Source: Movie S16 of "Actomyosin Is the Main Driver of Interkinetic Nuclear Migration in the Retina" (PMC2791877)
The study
In neuroepithelia, nuclei change position between the apical and basal surfaces during the cell cycle. The authors track nuclei in the retinal neuroepithelium of living zebrafish embryos and test what the microtubule and actomyosin cytoskeletons contribute, using drugs, morpholinos and dominant-negative or activated proteins.

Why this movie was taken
By its caption, it is the control for companion movies of embryos treated with the MyosinII inhibitors Blebbistatin or BDM. Nuclei carry H2B-RFP, shown in grey; two nuclei were coloured red and yellow by the authors so they can be followed (the colours are not separate markers). Single panel, confocal time-lapse of a volume. The caption says it begins at 32 hpf, with 30 min intervals over 8 h; the printed clock runs from about 3:04 to 12:04 h, so the stated duration does not match exactly. No scale bar; the apical and basal sides are not labelled. The match to the control movie rests on caption and file order; nothing in the frames states the treatment.

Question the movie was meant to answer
How do the positions of individual nuclei in a control retinal neuroepithelium change over several hours, for comparison with inhibitor-treated embryos?

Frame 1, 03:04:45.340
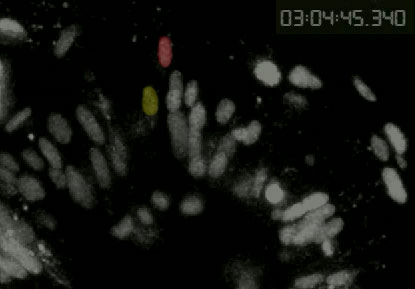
This is the zebrafish retinal neuroepithelium, a single layer of slender progenitor cells that each span from the apical to the basal surface. The cells are so narrow that their nuclei lie at many depths, so the tissue looks layered. In such epithelia, nuclei generally divide at the apical surface and spend interphase at varying depths; actomyosin and microtubules are candidate sources of the force that moves them. This control will show how far and how steadily nuclei travel when MyosinII has not been inhibited.

H2B-RFP marks chromatin only, so cell outlines and both surfaces are unseen, and the dark gaps probably hold unlabelled cells. Most nuclei are smooth ovals, stretched along what is probably each cell's long axis, as expected for interphase nuclei squeezed into thin cells. Their axes fan out from a common region, which suggests a curved retina whose basal side, toward the lens, lies where they converge; that polarity is my inference.

Both tracked nuclei are elongated, without condensed chromosomes, so neither is visibly in mitosis. One lies beyond the end of the neighbouring column of nuclei, probably the more apical; the other lies about one and a half nuclear lengths deeper, beside that column. A single frame cannot say which way either is moving.

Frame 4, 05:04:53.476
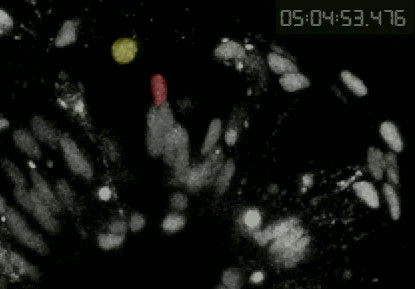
The tracked nucleus that began deeper has made a rapid move toward the presumed apical surface, probably preparing to divide. It first lay about one nuclear length more basal at 04:04, then climbed just over one and a half nuclear lengths by 04:34, still elongated, leaving its former place empty. By 05:04 it was higher still, about two lengths above its 04:04 position, and had rounded into a sphere. Rounding after such a climb suggests late G2 or early mitosis, and it supports the polarity inferred earlier. No chromosome plate or separating chromatin is visible, so division is not yet shown.

The other tracked nucleus shifted the opposite way, mostly in the first hour, and now abuts the outer end of the column. Neighbouring nuclei and the basal cluster drifted partly in the same direction, so only some of this is its own movement; crowding could have pushed it.

Two nearby nuclei thus moved independently, which tissue drift cannot explain. An actomyosin push is one candidate for the fast climb, but H2B-RFP shows chromatin, not the force.

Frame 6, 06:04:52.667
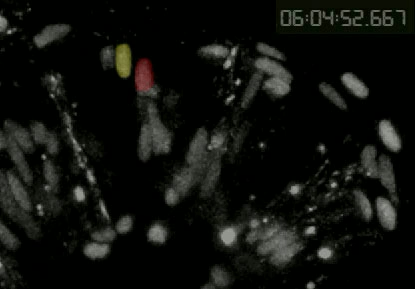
The progenitor that had rounded near the presumed apical surface has probably divided. By 05:34 its sphere was gone: the tracked nucleus was a narrow oval, with a fainter, smaller nucleus pressed against its side that had not been visible before. In zebrafish hindbrain at this stage prometaphase to anaphase takes only 7–12 min (PMC2727499), so segregation could easily fall between frames. Whether the pair are sisters is less certain: sisters should share chromatin equally, yet the companion is dimmer and its outline is only about 60% as large. Overlap or a neighbour shifting into view could explain that. Both are still together at 06:04, so the presumed daughters have not yet made a clear basal return.

The other tracked nucleus has reversed its earlier drift. It held its depth until 05:34, then moved almost half a nuclear length apically, while its neighbour stayed level and the basal cluster sank slightly. Whole-tissue drift therefore cannot explain the step. It remains elongated, so this could be an interphase fluctuation or the start of a pre-mitotic climb.

In the adjacent column, small puncta that had clustered near the apical end by 05:04 now form a string reaching almost to the basal cluster. It probably traces one or more cells along their full height, and may be debris of a dying cell or aggregated reporter.

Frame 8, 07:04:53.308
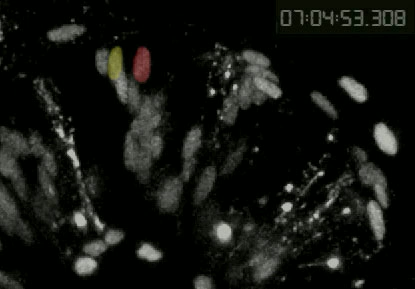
The second tracked nucleus has continued slowly toward the presumed apical surface and now lies level with the tracked nucleus of the probable division. It rose about a third of a nuclear length, mostly after 06:34, while much of the column beneath it and the basal cluster shifted the opposite way. Drift shared with those neighbours therefore cannot explain the rise, although the tissue may be deforming or rotating as it grows. The nucleus is still elongated and unrounded, so mitosis is not visible. This is far slower than the other nucleus's rapid pre-rounding climb, and an early G2 move or a passive interphase shift remains possible.

The presumed daughter moved slightly outward, then back, with little net basal progress. Its fainter companion stays alongside, but a third nucleus appeared just beneath it at 06:34 and persists. That nucleus may have entered from another depth; because it too could be a sister, the side-by-side pairing I proposed is now less certain.

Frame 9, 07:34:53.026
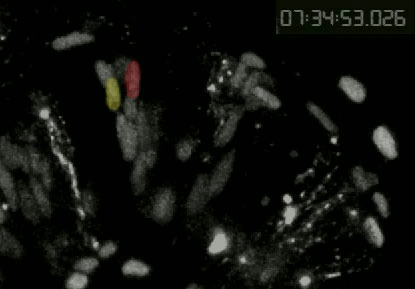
The presumed daughter appears to have moved basally, leaving the apical zone where its mother probably divided, but its identity across this step is uncertain. The tracked nucleus sank almost one nuclear length in 30 min. The fainter companion beside it, the basal cluster and the nuclei of the column sank too, but by only about a quarter to less than half a length, so roughly half a length exceeds the shared drift. It now lies below the companion instead of alongside it.

Its new place is close to where the third nucleus, which lay just beneath it at 07:04, would have drifted, and that nucleus is no longer separable. A faint nucleus, not resolved before, now lies between the companion and the other tracked nucleus, near the depth the presumed daughter left. Either the presumed daughter slid past or over its neighbour, or nuclei have been confused in this flattened view. If the tracking is right and the companion is a sister, one has started its return before the other, about two hours after the probable division. Displacement by neighbours or an active force could move it, and chromatin label cannot separate the two.

The second tracked nucleus sank by nearly half a length, close to the local drift, so its slow climb has paused rather than clearly reversed. It remains elongated, with no sign of mitosis.

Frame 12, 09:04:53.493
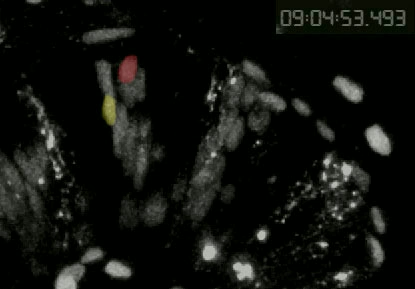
The second tracked nucleus has made a quick apical move past its neighbours and lost its slender interphase shape, possibly approaching mitosis. It first sank about a third of a nuclear length by 08:04, roughly in step with its column, with an unhighlighted nucleus just beyond its apical end. By 08:34 it had risen about three quarters of a length to that nucleus's level and become short and indented, with a small round nucleus at its side and faint ones beneath it. The column rose much less, so most of the climb was its own. It stayed brighter than the surrounding nuclei, which favours one nucleus overtaking others over a mistaken identity.

At 09:04 it remains near the presumed apical surface as a broad oval, with a dim nucleus just beneath; the small round one is no longer separate. Late G2 or early mitosis fits, but no chromosome plate is visible, and its outline stays smaller than that of the other progenitor when it rounded, so tilt or squeezing is possible. The small round nucleus could be a sister or a displaced neighbour.

The presumed daughter meanwhile sank about another half length, unevenly, while its companion stayed almost level, so roughly a third exceeds the basal drift. This halting return contrasts with the fast climb. Different forces or simple displacement by neighbours could explain that; chromatin alone cannot decide.

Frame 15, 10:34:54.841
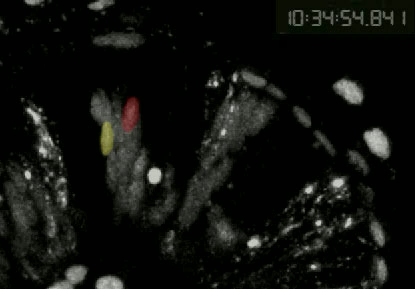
The second tracked nucleus has left the apical zone and moved basally, without a visible division. It narrowed by 09:34 and broadened again by 10:04 while sinking about a third of its length, although the column barely moved, so this slow descent was its own. The broadening may include overlap, because the nucleus lying beside it at 09:34 was no longer separable. It then slimmed and dropped about one nuclear length by 10:34. Much of the column sank too, by roughly two thirds of a length, so only about a third of that last step is its own. The earlier suggestion that it was approaching mitosis is now less secure: a brief mitosis could have fallen between frames, or this may be an interphase excursion.

The presumed daughter sank about a quarter length by 09:34, rose slightly by 10:04, then sank with the column, giving little clear evidence of independent migration. Tissue deformation or rotation may carry both nuclei, since nuclei outside the column moved much less.

Beside the column, a small round body became bright and compact and stayed so through 10:34. Persistently condensed chromatin without a plate or separation suggests a dying cell's pyknotic nucleus, although mitotic arrest or a change in depth is possible.

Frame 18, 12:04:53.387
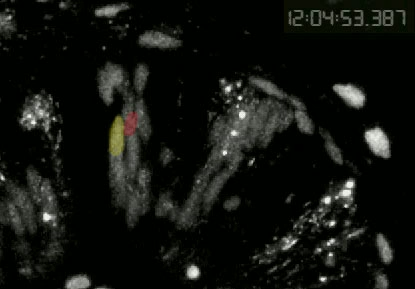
Both tracked nuclei remain in the upper-middle part of the column, elongated or oval, without condensed chromosomes, so interphase repositioning fits best. The deeper one rose, sank and rose again by about a quarter of its length per step, in step with the column's basal end; this is shared tissue movement with almost no net travel. The other held its depth until 11:34, then sank about a quarter length by 12:04 as the column edged apically. That short basal step is therefore its own, or neighbours pushed it: nuclei at the apical end moved farther outward meanwhile. Its shorter outline may mean tilt or overlap.

The condensed body beside the column dimmed and shrank without separating, favouring a dying cell's remnant over mitosis, though it may have left the imaged depth.

Across this control, rapid apical climbs were rare episodes among slow, reversible shifts. Comparison with inhibited embryos must test whether MyosinII drives either.

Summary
Retinal progenitors span the neuroepithelium, and their nuclei shift along the apicobasal axis during the cell cycle. In such tissues division is generally apical. Here H2B-RFP shows chromatin only, so polarity is inferred.

The initially deeper nucleus (yellow) climbed just over one and a half nuclear lengths toward the presumed apical surface between 04:04 and 04:34, and had risen about two lengths and rounded by 05:04. By 05:34 it was narrow again with a smaller nucleus beside it, so its cell probably divided between frames. It stayed apical until about 07:04. The highlighted nucleus then lay almost one length deeper by 07:34 (partly shared drift), although a close neighbour makes its identity across that step uncertain, and it later moved haltingly with its neighbours.

The other nucleus (red) first drifted basally and then rose slowly from 05:34 to 07:04. It made a quick rise by 08:34, passing a neighbour, was broad at 09:04, sank slowly on its own until 10:04, and then sank by 10:34, mostly with the column. No division was seen.

By 12:04 both lay deeper among neighbours, without condensed chromosomes. Actomyosin, microtubules or crowding could have moved them.

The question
The movie answers partly. In this control, individual nuclei changed depth irregularly and independently: slow, reversible shifts of a fraction of a nuclear length were interrupted by brief apical moves. The yellow nucleus's climb (04:04–05:04), followed by rounding and probable division by 05:34, is the clearest directed migration: its apical destination was empty before and its deep position empty after. The red nucleus's rise at 08:34 is weaker evidence because no division followed visibly. Basal moves (07:34, 10:34) were smaller once shared drift was subtracted, and the first may involve confusion between adjacent nuclei. Two highlighted nuclei, 30-minute sampling, unmarked surfaces and tissue movement limit measurement of speed or net travel. The movie provides a baseline but cannot by itself show a MyosinII requirement.

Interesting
1. The presumed sisters may have departed at different times: at 07:34 the tracked one lay below its companion. Unequal return might reflect crowding or different fates; most zebrafish retinal divisions that yield an Ath5-positive progenitor are asymmetric (PMC7679139). Confidence is low, because the companion is smaller and dimmer than an equal sister should be and the tracked nucleus could have been confused with a neighbour at 07:34. Faster imaging with a membrane marker, then lineage tracing and fate markers, would test it.

2. Bright puncta increased from 05:04, first as an apical cluster in the column beside the tracked nuclei, then as radial strings by 06:04. They persisted there and in another sector, with a granular cluster at 12:04. They could be fragmented chromatin from dying cells or reporter aggregates within thin processes. The Blebbistatin and BDM movies, with closely matching clocks, show no such strings, so the imaging schedule alone is an unlikely cause, though light dose or expression may differ. I am confident they appeared, but not of their origin. Annexin V or active caspase-3 labelling, with unimaged controls, would distinguish these.

3. Flattened nuclei lay across the columns' outer ends, most clearly at 12:04, nearly perpendicular to the progenitor nuclei. They may belong to retinal pigment epithelium, which in zebrafish is a squamous layer over the apical side of the neural retina by this age (PMC8530511); that would support the inferred apical side. Periocular cells are an alternative. Confidence is moderate for the arrangement and low for identity. A pigment-epithelium reporter with apical ZO-1 or aPKC labelling would test this.

